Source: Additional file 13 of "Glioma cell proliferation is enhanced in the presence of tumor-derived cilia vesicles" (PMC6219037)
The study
The authors use piggyBac transgenesis to make patient-derived human glioblastoma lines that stably express Arl13b:GFP, so that primary cilia can be seen in living tumour cells without staining. They film these cilia and ask how cilia relate to tumour cell proliferation.

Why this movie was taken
It is one of a set of time-lapse recordings of untreated, proliferating cells from several clones; this one is clone C6 of the L0 line. The only signal is green: mouse Arl13b, a membrane-bound GTPase of the cilium, fused to GFP, which marks cilia. No nuclear dye is listed for this movie, so cell bodies and nuclei are not specifically marked. Single panel, widefield epifluorescence, 40×/0.95 air objective, adherent cells on a glass-bottom dish at 37 °C and 5% CO2. One image every 10 min for 20 h (121 frames), exposure 2.5 s per image. No clock or scale bar is visible in the frames supplied, and pixel size is not stated.

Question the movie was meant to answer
How do the shape, length, position and integrity of primary cilia behave over many hours in live glioblastoma cells?

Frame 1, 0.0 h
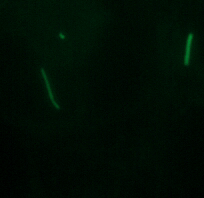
These glioblastoma cells can each build a primary cilium, a single membrane-sheathed antenna that grows from the mother centriole (the basal body) around a microtubule axoneme. Intraflagellar transport carries tubulin and other cargo along it, so its length reflects a balance between assembly and disassembly. Arl13b sits in the ciliary membrane, where in other cells it activates Arl3 to release lipidated cargo and supports Hedgehog signalling. Arl13b:GFP therefore outlines the ciliary membrane but not the axoneme or centrioles. Cycling cells usually dismantle the cilium before mitosis, freeing the centrioles for the spindle, and regrow it afterwards. Twenty hours of filming tests whether tumour cilia hold their length, move, shed pieces or disappear.

At the start, at least two cells appear to be ciliated, with Arl13b concentrated in two separate rods. One is straight and bright; the other is longer, thinner and dimmer, and bends near one end, so its axoneme is probably flexed. A third, short Arl13b-positive body could be a young or shortening cilium, a long one pointing along the optical axis, or a shed fragment. Faint haze probably comes from reporter in cell bodies or autofluorescence. The area between the rods shows no cilium, but unmarked cells could still lie there.

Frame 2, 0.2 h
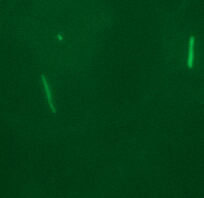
Both cilia persist, and over ten minutes the cells mostly reposition and flex them rather than build or dismantle them. The straight cilium keeps its length and swings by only a few degrees, as expected if its axoneme is stable and its basal body stays anchored. The longer, thinner cilium changes more: its bend relaxes, so the flexed axoneme seen earlier was a passing shape, perhaps set by contact, fluid movement or shifting cytoskeleton at its base.

That cilium also looks roughly a tenth shorter. Tilt out of the focal plane could explain this as well as early resorption, and no shed piece appears beside it. The two cilia shift by about the same small amount in nearly the same direction, so drift shared by the whole field could account for most of their travel. The small Arl13b-positive body moves less and rotation differs between the rods, so some local movement of cells or basal bodies probably contributes. The small body remains unidentified. Background and cilia brighten together, pointing to illumination or display scaling rather than Arl13b recruitment.

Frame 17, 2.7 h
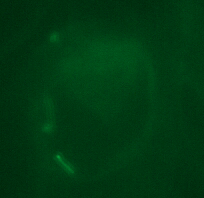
The thin cilium is drawn out to about twice its starting length and then breaks into two Arl13b-positive pieces between 2.3 and 2.5 h. By 0.3 h it has shortened to about three quarters of its first length and carries a swelling, which sits at its upper end by 0.5 h. From 0.7 h that end stays nearly in place while the lower end travels away and bends. The summed Arl13b signal changes by only about a quarter during this lengthening, so existing membrane was probably stretched, or a tilted cilium lay flat, rather than much new membrane added. Pull on a tip stuck to the dish or a neighbour by a moving cell would fit.

At 2.3 h Arl13b runs unbroken along the bent shaft; ten minutes later there is a clear gap close to the bend. The two pieces together carry about the signal of the cilium before it parted, and each is brightest at the end facing the gap, as if membrane had gathered at new tips. Scission is therefore the best reading. Two cilia lying end to end and sliding apart remain possible, because the pieces sit at different depths. Without a basal-body marker, neither piece can be called shed.

The straight cilium bends briefly at 0.3 h, straightens, and is carried out of view around 1.0 h at unchanged length, so it was not resorbed. The small body persists. Diffuse reporter now outlines what is probably a rounded cell beside the pieces.

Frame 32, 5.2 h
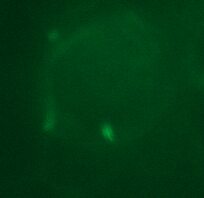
The two Arl13b-positive rods now behave as separate structures. The upper one stays in place beside the cell, while the other travels about twice its own length across the cell region, swinging as it goes. Around 3.5 to 4.0 h both are sharp with nothing joining them, so an unseen middle segment now looks unlikely. Scission still fits best, though two independent cilia are not excluded. The mobile rod could be a cilium carried by a moving basal body or cell, or a loose fragment; its travel alone cannot decide.

The stationary rod holds its length until about 5.0 h and bears a hooked, bulbous lower end, perhaps where membrane gathered after the break. The mobile rod's swelling does not stay at one end: it is at the upper end at 2.7 and 3.0 h, nearer the middle or lower end at 2.8 and 3.2 to 3.3 h, at the upper end again from 3.5 to 4.0 h, then past the middle at 4.2 to 4.3 h. Membrane or cargo may shuttle along the shaft, or the rod may flip or fold; one image every 10 min is too slow to tell. Its shorter form by 5.2 h is not clear resorption, because it, the other rod and the small body all lose focus.

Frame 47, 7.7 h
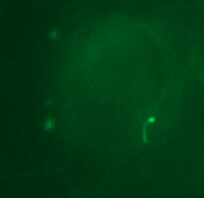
The rounded cell and its mobile cilium now seem to move together, leaving the other Arl13b-positive bodies behind. The diffuse reporter outlining the cell retreats from the stationary rod, while the mobile rod swings close to a right angle near the cell's lower edge, most of it between 6.2 and 6.3 h, and travels the same way. This favours a cilium anchored by its basal body to a crawling or rotating cell over a loose fragment. Its short form at 6.8 h gives way to one about twice as long ten minutes later, so tilt or focus fits better than resorption and regrowth. By 7.7 h it has a bent neck and a compact bulb, perhaps membrane and cargo gathered at the tip; no shedding is visible.

The stationary rod does not hold its length after all: its shaft comes apart between 5.2 and 5.7 h, partly hidden by blur. When it sharpens at 5.7 h it is a clump on a short stalk, with a separate dot where the shaft's upper end used to be and an empty stretch between. The stalk shrinks further by about 6.8 h. Breaking up in the middle, rather than drawing back toward one end, fits a detached cilium whose axoneme is lost while its membrane beads. This strengthens the scission reading, though an attached cilium disassembling remains possible.

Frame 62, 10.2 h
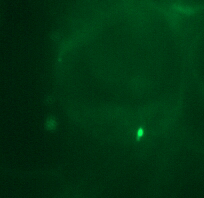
The cilium on the rounded cell undergoes a large, reversible shape change. Its shaft lengthens from 7.7 h to almost three times its apparent length at 9.0 h, then shortens to a brilliant compact body by 10.2 h. Its lower end moves relatively little while the bulb swings out and back, so the lower end is probably the base, though an adhered tip would look similar. The long shaft is thin, dim and kinked, suggesting stretched or unfurled membrane. The final brightening fits a cilium turned end-on, with Arl13b summed through depth, or membrane gathered during rapid retraction; neither proves resorption, and no shed piece appears beside it.

The small upper body resolves into two dots by 9.0 h. One stays and blurs, while the other shifts to the cell margin, where the returning cell edge may have picked it up. That return means the earlier separation was not lasting migration. The stationary clump never regrows a shaft, favouring a detached remnant. The moving patch opposite is probably part of a neighbouring cell.

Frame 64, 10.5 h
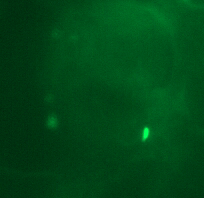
The cell keeps its bright cilium after the earlier shortening, and the shortening has stopped for now. At 10.2 h Arl13b is concentrated in a bulb with a dim tail below. Ten minutes later the signal is tapered, and by 10.5 h the bright zone covers most of the short shaft while the overall length grows only slightly. Membrane or cargo gathered in the bulb may have spread back along the shaft, or a cilium nearly end-on may have tilted toward the focal plane. The brightest part is saturated and the whole field brightens by 10.5 h, so how much Arl13b moved cannot be read from these images. Nothing here points to continued resorption, and no shed piece appears.

The cilium shifts sideways by less than half its length, keeping nearly the same orientation, while the diffuse reporter shows the cell reshaping around it. This fits a basal body carried by the cell. The margin dot moves inward by 10.3 h; the dot farther up at 10.5 h may be the same body or another coming into focus. The stationary clump remains in place without regrowing a shaft, so it still looks like a detached remnant.

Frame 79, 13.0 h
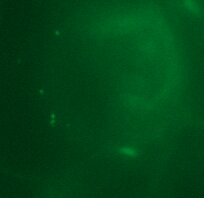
The stationary clump breaks up while the cell turns its cilium nearby. At 11.5 h a small Arl13b-positive dot appears against the clump, then moves toward the cilium by 11.8 h. As it leaves, the clump's summed signal falls to about half, while a dot farther up keeps its brightness, so the dot probably came from the clump. What remains by 12.5 h is a short row of two beads, consistent with membrane left on the glass and still vesiculating.

The cell swings its cilium through roughly a right angle and carries it along its lower edge, with most of the turn between 11.3 and 12.0 h. The narrow end leads the sweep and the rod regains some apparent length, so tilt explains the compact form at 10.5 h better than resorption does. A repositioning basal body or a rotating cell could drive this. The cilium dims by 12.7 to 13.0 h just as the small bodies sharpen; they therefore lie at different depths, and the dimming is probably focus rather than Arl13b loss.

The patch earlier called part of a neighbouring cell now looks like another cilium, kinked between a narrow shaft and thicker end. It enters by 11.3 h, then blurs and partly withdraws.

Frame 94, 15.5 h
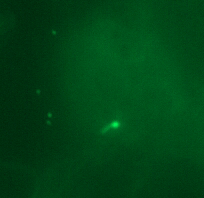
The cell keeps its cilium and repositions it in two phases. First it undoes part of its earlier turn: between 13.2 and 13.8 h the rod swings back by roughly 50° while blurred and compact. It then only wavers at the lower edge until 14.7 h, becoming sharp and bright, so the earlier dimming was focus rather than Arl13b loss. Back-and-forth turning suits a basal body or cell that rocks rather than one rotating steadily. Then, within about 20 min, the cilium moves roughly its own length into the cell region, while the reporter's crescent gives way to a broad haze extending toward the stationary beads. The cell probably changed shape or height and carried the cilium along; this is no evidence of mitosis.

From 14.8 h Arl13b forms a bulb with a dim tail, as at 10.2 h. A bent cilium pointing partly along the optical axis, or membrane and cargo gathering at one end, would explain this. By 15.5 h the tail has swung about 50° from its direction at 15.0 h while the bulb shifted less, so my earlier assignment of the narrow end as the base is now uncertain.

The stationary clump persists as two clearly separated beads, still consistent with a detached remnant.

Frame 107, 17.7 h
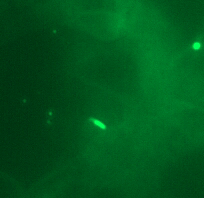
The cell keeps its cilium through another change of shape. The cilium ends about as long as it began, so the bulb-and-tail form was not a stage of resorption. From 15.8 to 17.3 h it blurs through notched, wedge-like and compact forms, then at 17.7 h it is a sharp rod, bright along most of its shaft with a dimmer narrow end. A bent, tilted cilium settling into the focal plane explains this most simply, though Arl13b-bearing membrane may also have spread along the shaft. The ends cannot be followed through the blur, so the base remains unassigned.

Around it the cell reorganises: the edge of the diffuse reporter withdraws from the stationary beads between about 16.2 and 17.0 h, and by 17.0 h the reporter surrounds a dim oval beside the cilium, probably a nucleus in a flattening cell. The beads blur into rings at 16.7 h, so a change of focal plane adds to this, but the withdrawal begins while they are still sharp.

The two beads persist. A dot farther out appears to move away from the cell, leaving a faint spot behind. The very bright round body that enters at 17.5 h could be an end-on cilium or a vesicle.

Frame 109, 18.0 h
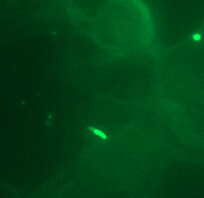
The cell carries its cilium a little farther, and the dim oval above it, probably a nucleus, moves broadly the same way. The cilium shifts by a bit under half its length and the beads only about a quarter to a third as far, so shared drift explains part of this motion but not all. A basal body coupled to the nucleus would fit. However, a second dim compartment, set off by a thin bright line, now shows between the oval and the cilium and lies directly against the cilium. Which of the two belongs to the ciliated cell is not settled, so the coupling is only a guess.

The cilium arches at 17.8 h and largely straightens by 18.0 h at nearly unchanged length, showing a flexible but intact shaft. Arl13b stays concentrated away from the dim narrow end, so neither resorption nor shedding is evident.

Meanwhile the diffuse reporter beside the oval fades, and a rounded, sharp-edged cell margin emerges above it. This could be a neighbour contracting or a lobe of the same cell. The bright round body moves the opposite way to the cilium, with a faint strand leading toward it, so it is probably on a thin process or a neighbouring cell, though its identity remains unclear.

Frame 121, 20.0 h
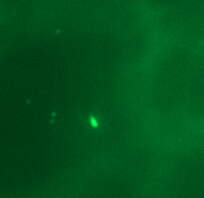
The cell keeps its cilium to the end while swinging and relocating it. Until 19.0 h the dim narrow end stays almost still while the bright end swings closer to upright, which modestly favours the narrow end as the base. The dim compartment against the cilium becomes a clear rounded shape by 18.7 to 19.0 h, with the cilium at its margin, as the larger oval above fades from view. It may be the ciliated cell's nucleus, or a gap between cells. Between 19.0 and 20.0 h the whole cilium moves roughly its own length, three to four times farther than the stationary beads, so a moving basal body or cell probably carries it.

Its bend at 18.3 h gives way to a neck and thicker distal part at 18.7 h, then the neck fades and apparent length falls by about a third. Early resorption is possible, but tilt and defocus fit as well: the cells and bright round body blur while the beads separate more clearly until 19.7 h. No shed piece appears.

The rounded margin encloses a dim oval, probably a nucleus, from 18.3 h before fading, favouring a neighbouring cell over a lobe. The beads persist without regrowing a shaft, consistent with a detached remnant.

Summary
Each glioblastoma cell can project one cilium from its mother centriole. Arl13b:GFP reports the ciliary membrane, not the axoneme or basal body. At 0.0 h two cells appear ciliated. The straight cilium leaves view around 1.0 h, unchanged in length. The thin one swells at one end by 0.5 h, is drawn out to about twice its length with that end almost fixed, and parts into two Arl13b-positive pieces between 2.3 and 2.5 h, most likely by scission.

The pieces then differ. The stationary one loses most of its shaft between 5.2 and 5.7 h, leaving a clump and a dot at its former upper end. The clump gives off another dot at 11.5–11.8 h, losing about half its signal, and ends as two beads still present at 20.0 h, probably membrane left on the glass. The mobile piece persists, moving with a cell that repeatedly changes shape, so it is probably anchored by its basal body. It flexes, extends almost threefold in apparent length by 9.0 h, is compact by 10.2 h, turns through about a right angle by 12.2 h and partly back by 13.8 h, shows a bulb and tail at 14.8–15.5 h, and is a rod again at 17.7 h. No cell visibly divides.

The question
The movie answers much of this. Position and shape are clearest: the retained cilium can be followed as it moves and bends, though its ends cannot always be told apart through blur. Apparent length varies widely and often recovers, sometimes doubling within 10 min (6.8–7.0 h), so tilt and focus in a single widefield plane prevent a true measurement. The final shortening by about a third, after 18.7 h, could be early resorption or tilt. Integrity is the main finding: one continuous cilium at 2.3 h is two pieces at 2.5 h, and one piece then breaks into beads. Two cilia lying end to end are not fully excluded. One retained cilium, without a cell-cycle marker, cannot link these behaviours to proliferation.

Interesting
1. The stationary piece fragments and never regrows, while the mobile piece persists. This could mean a cilium was cut and only the part with a basal body survived. The summed Arl13b of the two pieces at 2.5 h is about that of the single cilium just before. Two other recordings of this clone show related behaviour: in one a long cilium separates from its bright tip and the rest collapses within minutes; in the other a detached tip breaks into small dots. In other cells, partial shedding can carry tubulin with the membrane (PMC6699714), and raising ciliary PIP2 causes actin-dependent fission (PMC8789910). Here the near-fixed swollen end suggests a tethered tip torn by a moving cell. Confidence is moderate to high for a detached remnant, moderate for scission, low for traction. Centrin or PACT labelling plus a live axonemal marker, imaged in fast z-stacks, would test it.

2. Arl13b repeatedly gathers in a swelling that shifts along the shaft (2.7–4.3 h) or forms a bulb with a dim tail and later a rod (14.8–17.7 h). Membrane or cargo may accumulate and redistribute without the cilium being resorbed. Confidence is low, because bending, flipping or an end-on view looks similar, and the brightest frames are saturated. Three-dimensional imaging with an IFT marker, and photobleaching of the bulb, would separate these. Comparing reporter levels would show whether extra Arl13b contributes; it lengthens motile cilia in zebrafish (PMC5383854).

3. The cilium and a probable nucleus shift together at 17.7–18.0 h, farther than the beads. The basal body may be coupled to the nucleus through the cytoskeleton. Confidence is low, because a second dim compartment lies closer to the cilium and neither is labelled. Nuclear and centrosomal labels with LINC-complex or dynein disruption would test this.

